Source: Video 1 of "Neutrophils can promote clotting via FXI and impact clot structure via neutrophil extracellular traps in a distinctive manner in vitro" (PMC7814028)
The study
The authors work in vitro with neutrophils isolated from healthy human blood and with PLB-985 cells, a human leukaemia line treated with DMSO to become neutrophil-like. They ask how neutrophils, and the neutrophil extracellular traps (NETs) they can release, affect blood clotting, clot structure and clot breakdown.

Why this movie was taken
It belongs to the part of the study that checks NET formation (NETosis) by fluorescence imaging. The usual stimulus is PMA (20 or 100 nM, two hours to overnight). In the paper's matching still images, blue is DAPI-stained DNA and green (cyan where it overlaps blue) is an Alexa Fluor 488 label for citrullinated histone H3, a marker of NETosis; the same colours probably apply here. Single panel. The caption gives no details, so the cell type, the treatment, the scale and the frame interval are not known. The methods describe this staining only on fixed cells, so it is unsure whether the frames are a time-lapse, a focus series or a rotating 3D view.

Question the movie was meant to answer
Where are the DNA and the green/cyan signal in and around these cells, and do they change across the frames?

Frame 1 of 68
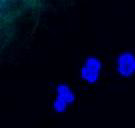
Neutrophils carry their DNA in a compact nucleus pinched into a few lobes joined by thin bridges, a shape thought to help them squeeze through tissue. When strongly stimulated, for example by PMA, some undergo NETosis: in other work, granule proteases and, under many stimuli, the enzyme PAD4 modify histones, with PAD4 converting arginines to citrulline. This weakens histones' grip on DNA, and the chromatin swells, mixes with granule proteins and is expelled as a sticky web that can trap microbes and promote clotting. Here DAPI reports DNA and the second label probably reports citrullinated histone H3, so the movie can test whether that mark sits on intact nuclei or on released chromatin.

At this point three cells still hold dense, sharply bounded DNA with no detectable histone label. Two nuclei are clearly lobed, and the third is rounder with a dimmer middle, perhaps lobes folded into a ring, so these cells appear not to have decondensed their chromatin. Well away from them, a faint, diffuse patch carries both signals, with a thin strand at its edge. It is probably NET material or a swollen, ruptured cell, though out-of-focus light could also blur it. One frame cannot show whether anything is being released.

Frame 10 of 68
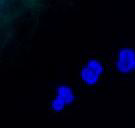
The neutrophils keep their chromatin condensed while their nuclear lobes rearrange, which suggests living cells shifting their nuclei rather than entering NETosis. In the middle cell, the small side lobe gives way to a broad, rounded one with a dimmer spot, set against a second lobe. The waist of the neighbouring nucleus becomes more distinct, and the third nucleus slides a fraction of its length without swelling. In neutrophils generally, very low lamin A leaves the nucleus flexible (PMC6288403), so cytoskeletal forces may be moving the lobes here.

A separate event lasts only one frame. At frame 2 a compact, notched body, a little under half the area of a nucleus and richer in the second label than in DAPI, lies against the third nucleus; by frame 3 it is gone. It was probably a ruptured cell or a fragment with exposed chromatin drifting past, because the nucleus it touched stays unlabelled.

This passing body, and nuclei that change independently beside a stationary patch, make a rigid rotating view less likely. A focus series could still reveal different lobes, and DAPI enters intact living cells poorly, so time-lapse is favoured but not proven. The patch keeps both signals without spreading; its early dimming also affected the nuclei, so it does not indicate NET loss.

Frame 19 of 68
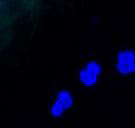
The cells keep their DNA condensed and lobed while their nuclei move, so this interval gives no sign of chromatin being expelled. All three nuclei shift the same way overall, the two-lobed one farthest from the edge of the field most, while the dual-labelled patch holds its place. In the middle cell, the rounded lobe loses its dim spot and a side lobe stands out again. The nuclei brighten together without swelling, which fits a change in focus or staining rather than decondensation.

One small, faint DAPI-positive body sweeps past the two inner cells between frames 11 and 17. It follows a continuous, curving path about four nuclear lengths long, at its fastest more than one nuclear length per frame, then slows and almost stops. It is probably a fragment or out-of-focus cell carried by fluid until it settles or catches on something, although a fast crawling cell cannot be excluded without the frame interval. Such a path strengthens the case for a time-lapse of a wet sample.

That weakens my earlier reading of forces inside the cells: flow could be rocking loosely attached cells, living or fixed. The second label stays confined to the patch, which probably attaches more firmly.

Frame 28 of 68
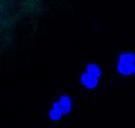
The two-lobed neutrophil's nucleus is changing arrangement without visibly decondensing. It first keeps a large lobe and a small one, then late in the interval the large lobe narrows while the small one broadens and extends alongside it, leaving a notch between them. Its DNA stays dense and sharply bounded, and its total area barely changes, so the lobes have probably swung or rolled around their thin connection rather than chromatin passing from one to the other.

The neighbouring nuclei mostly just drift the same way and by less, the middle one with its outline nearly kept. A shared drift fits flow or gradual settling, and the extra reshaping in one cell fits either internal cytoskeletal forces or that cell turning over.

The faint DAPI-positive body that swept past earlier now stays close to where it stopped, drifting slightly with the nuclei and fading. It has probably settled or become caught, then slipped out of focus. The second label still appears only in the stationary patch, giving no evidence of new NETosis.

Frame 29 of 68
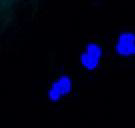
The neutrophils themselves change little here. All three nuclei, the dual-labelled patch and the faint DAPI-positive body jump the same way by nearly the same distance, about three-quarters of a nuclear length, in a single frame, so the stage, sample or cropped view moved rather than the cells. Flow or crawling would be unlikely to carry separate cells and the anchored patch together. Part of the patch now lies outside the field, so its smaller visible area does not mean chromatin was lost.

Allowing for that jump, the nuclei keep their spacing and remain compact. The two-lobed nucleus partly closes the notch between its lobes as the lower lobe narrows, while the middle nucleus keeps its side lobe. These small differences fit continued lobe shifting or a slight focus change, and nothing suggests that a long stretch of time was skipped. The faint body keeps its place relative to the cells, as expected if it has settled or been caught. The second label is absent from the nuclei, so NETosis remains undetected in these cells.

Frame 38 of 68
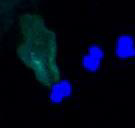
Material resembling a NET now lies against the two-lobed neutrophil: a broad, veil-like sheet carrying the second label and weaker DAPI, narrowing into two arms that meet the nucleus. It is absent at frame 29 and already present with both arms at frame 30, at more than half its frame 38 area. It then spreads away from the cell until about frame 35, its near end staying at the nucleus while its far end lengthens and broadens and a bright fold sharpens inside. By frame 38 it covers about seven times the area of a nucleus. Its DAPI starts relatively weak and catches up over the first few frames. Sudden expulsion of chromatin that then unfurls is the most tempting reading.

The supposed donor nucleus, however, stays dense, bounded and unlabelled, merely becoming stockier as its notch fills. In PMA-stimulated neutrophils the nucleus first loses its lobes and its chromatin swells to fill the cell before the membrane breaks (PMC6138659). The sheet may therefore be a partial release, though saturated DAPI could hide DNA loss, or a NET from another cell that was carried in, snagged here and spread out. A skipped stretch of recording is possible but not suggested by the nuclei, which barely change between frames 29 and 30. The other two nuclei remain compact.

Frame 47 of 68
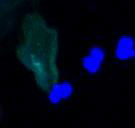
The NET-like sheet has largely stopped spreading outward, but its near end has begun to creep along the side of the neutrophil it touches. The sheet keeps its fold and two arms, its far end narrowing slightly, while the near tip moves down the flank of the nucleus by a small fraction of the nuclear length, more than the nucleus itself drifts. The second label falls by about a tenth, mainly in the arm nearest the other cells, while DAPI in the sheet holds steady. Bleaching of that label or an imaging effect could explain this, so it need not mean that a histone mark was lost.

The adjoining nucleus stays dense, unlabelled and constant in area, and a notch gradually reopens between its lobes, the reverse of the blending expected in decondensation. A sheet that slides past a nucleus while that nucleus loses nothing visible behaves like a web draping over the cell. That weakens my earlier reading of ongoing release, and a NET formed earlier, perhaps by another cell, fits better, although a brief partial release remains possible.

Beyond this cell, a very faint body begins to enter at the edge of the field, too dim to identify.

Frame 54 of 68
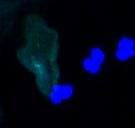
The NET-like sheet is draping further over the neutrophil rather than gaining material. Its near tip slides down past the middle of the adjoining nucleus, and the arm facing the other cells, which develops a slight kink, comes to overlap the nuclear edge, which looks paler there. Meanwhile its far end becomes fainter and the second label keeps falling slowly, while DAPI in the sheet does not fall. A pliable chromatin web shifting in fluid or tilting could do this, and steady DAPI argues against the DNA being digested. Overlap is the simplest account of the pale edge, though saturated DAPI hides whether their chromatin is joined.

The adjoining nucleus stays dense and compact. The notch that had reopened on its sheet-facing side fills again while the opposite one remains, so its lobes have probably turned rather than decondensed.

The middle nucleus shows a sharper cleft between its lobes. Nuclei and fold drift together slightly. The faint body at the edge of the field now carries a trace of both signals, but is too dim to identify. None of the nuclei shows clear second label of its own, so there is still no evidence of new NETosis.

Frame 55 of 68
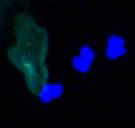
The neutrophils and the NET-like sheet are essentially unchanged. All three nuclei, the sheet and its bright fold jump the same way by nearly the same distance in one frame, so the sample or view moved, as at frame 29. This shared shift says nothing about whether the sheet is tethered to the adjoining cell. The third nucleus, previously touching the edge of the field, is now fully visible as a compact, bounded body, so its fuller outline is not swelling.

The sheet's histone-type label looks stronger relative to its DAPI, notably in both arms and toward the far end, and its edges are crisper. A one-frame gain across existing material fits refocusing or an image refresh better than new citrullination. It also suggests that the recent fading of the arm and far end was at least partly optical, not loss of chromatin. The adjoining nucleus keeps its notch and its paler contact edge, and no nucleus shows clear histone label of its own.

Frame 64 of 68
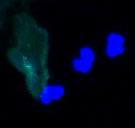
The neutrophils still hold their chromatin in compact nuclei, so nothing suggests that NETosis is advancing in them. The third nucleus moves a little opposite to the slight drift of the other two, and the small bulge on its side smooths out. Uniform flow or stage drift cannot explain that alone; its cell probably turned or shifted independently, by crawling or by rocking if loosely attached.

The sheet keeps its central fold and continues to settle along the adjoining cell. Its near tip reaches farther down the side of the nucleus by about frame 59, then wavers there, and its outline widens by only a few per cent while the total second label hardly changes, which suggests existing material spreading rather than more being released. The arm facing the other cells kinks most around frames 59 and 60, then partly straightens, as a pliable web might when pulled or tilted. The label fades slightly in the far end and in that arm, too little to read as a change in citrullination. The pale rim persists where the arm crosses the dense nucleus, consistent with overlap but not proof of continuity.

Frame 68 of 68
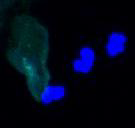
The neutrophils end the movie with their DNA still packed in compact, sharply bounded nuclei, and none has visibly progressed through NETosis. The third nucleus keeps leaning, its upper part tilting away from the other two while its size barely changes, so its cell is probably turning or being rocked. The middle nucleus slightly deepens its cleft as its side lobe slims, and the nucleus beside the sheet smooths its notch again, both consistent with lobes rotating rather than chromatin loosening.

The NET-like sheet drapes a little farther down the adjoining nucleus, its tip now well past the middle, and its dim margins widen slightly while the total second label stays the same, so it is spreading rather than visibly being fed. Its arm facing the other cells bows outward a little more near the neutrophil, so the straightening at frame 64 was temporary, as expected of a soft web moving in fluid, though slight defocus could contribute. The second label remains on the sheet, not the intact nuclei. The sheet's origin stays unresolved: it overlaps a condensed nucleus, but no frame shows DNA leaving it.

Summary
Neutrophils normally keep their DNA in a compact, lobed nucleus. In NETosis, as known from other work, the nucleus loses its lobes and the chromatin swells until the membrane breaks and a web is expelled (PMC6138659). Here three nuclei stay dense, sharply bounded and nearly constant in area from frame 1 to 68. Their lobes change arrangement, most clearly beside the later sheet (frames 19–28), in the middle cell (54–68) and in the third cell (55–68), probably because nuclei or whole cells turn.

A faint patch with both labels is present from the start, probably NET material or a ruptured cell. A compact body with both labels lies against the third nucleus in frame 2 only, and a faint DAPI-positive body sweeps past the cells in frames 11–17 and then stops. Between frames 29 and 30 a NET-like sheet appears against one nucleus. It spreads away from the cell until about frame 35, to about seven nuclear areas. From about frame 40 its near end creeps along that nucleus, by nearly half a nuclear length, and comes to overlap it. Shared jumps at frames 29 and 55 reflect movement of the sample or view. Sudden release was my first reading, but a NET formed elsewhere that was carried in and draped over the cell now fits better. The frame interval is unknown, but the drifting bodies, and crawling cells in the paper's second movie, make a live time-lapse likely.

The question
The movie answers this partly. Strong DAPI stays in the three compact nuclei throughout. The second label lies outside them: with weaker DAPI in the diffuse patch, in the passing body of frame 2, and from frame 30 in the sheet. The main change is the sheet's appearance between frames 29 and 30. Its second label then falls by nearly a fifth from frame 38 to 54 and mostly recovers in one frame at 55, so that fading is largely an imaging effect. From about frame 50 the sheet overlaps a paler nuclear edge, but no frame shows DNA leaving. The movie cannot establish the sheet's origin or the marker's identity. The label could be an antibody to citrullinated histone H3, as in the still images, but live cells with unlabelled intact nuclei and labelled exposed DNA would look the same with a membrane-impermeable DNA dye, as used in other live NET imaging (PMC10285529). Unlabelled nuclei may therefore simply be out of reach of the probe.

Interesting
1. The sheet meets a nucleus that stays condensed (frames 30–68). In the paper's second movie, by contrast, one nucleus loses its lobes and its DAPI spreads to about 1.7 times its area at under half its brightness, over many frames. Nothing like that happens here. The sheet could be another cell's NET that snagged, simple overlap, or partial release of nuclear or mitochondrial DNA. I favour snagging or overlap, with low to moderate confidence, because the sheet's outward spread from a fixed near end also fits release. Live z-stacks with unsaturated DNA signal, a membrane dye and differently labelled donor cells would test it.

2. DAPI and the second label vary separately across the sheet, with a bright fold where both are strong, and the DAPI is relatively weak when the sheet first appears. Folding could concentrate chromatin, the two probes could bind at different rates, or citrullination could be uneven. The pattern is clear, its cause uncertain. Ratio imaging against a total-histone label, with and without PAD4 inhibition, would help.

3. Nuclear outlines change separately without swelling, and the third nucleus moves against the others' slight drift at frames 55–64. Living cells may be moving their nuclei, or loose cells may be rocking. The changes are fairly clear, their cause is not. Imaging with viability and membrane dyes, comparing fixed cells, actomyosin inhibition and controlled flow, would separate these.

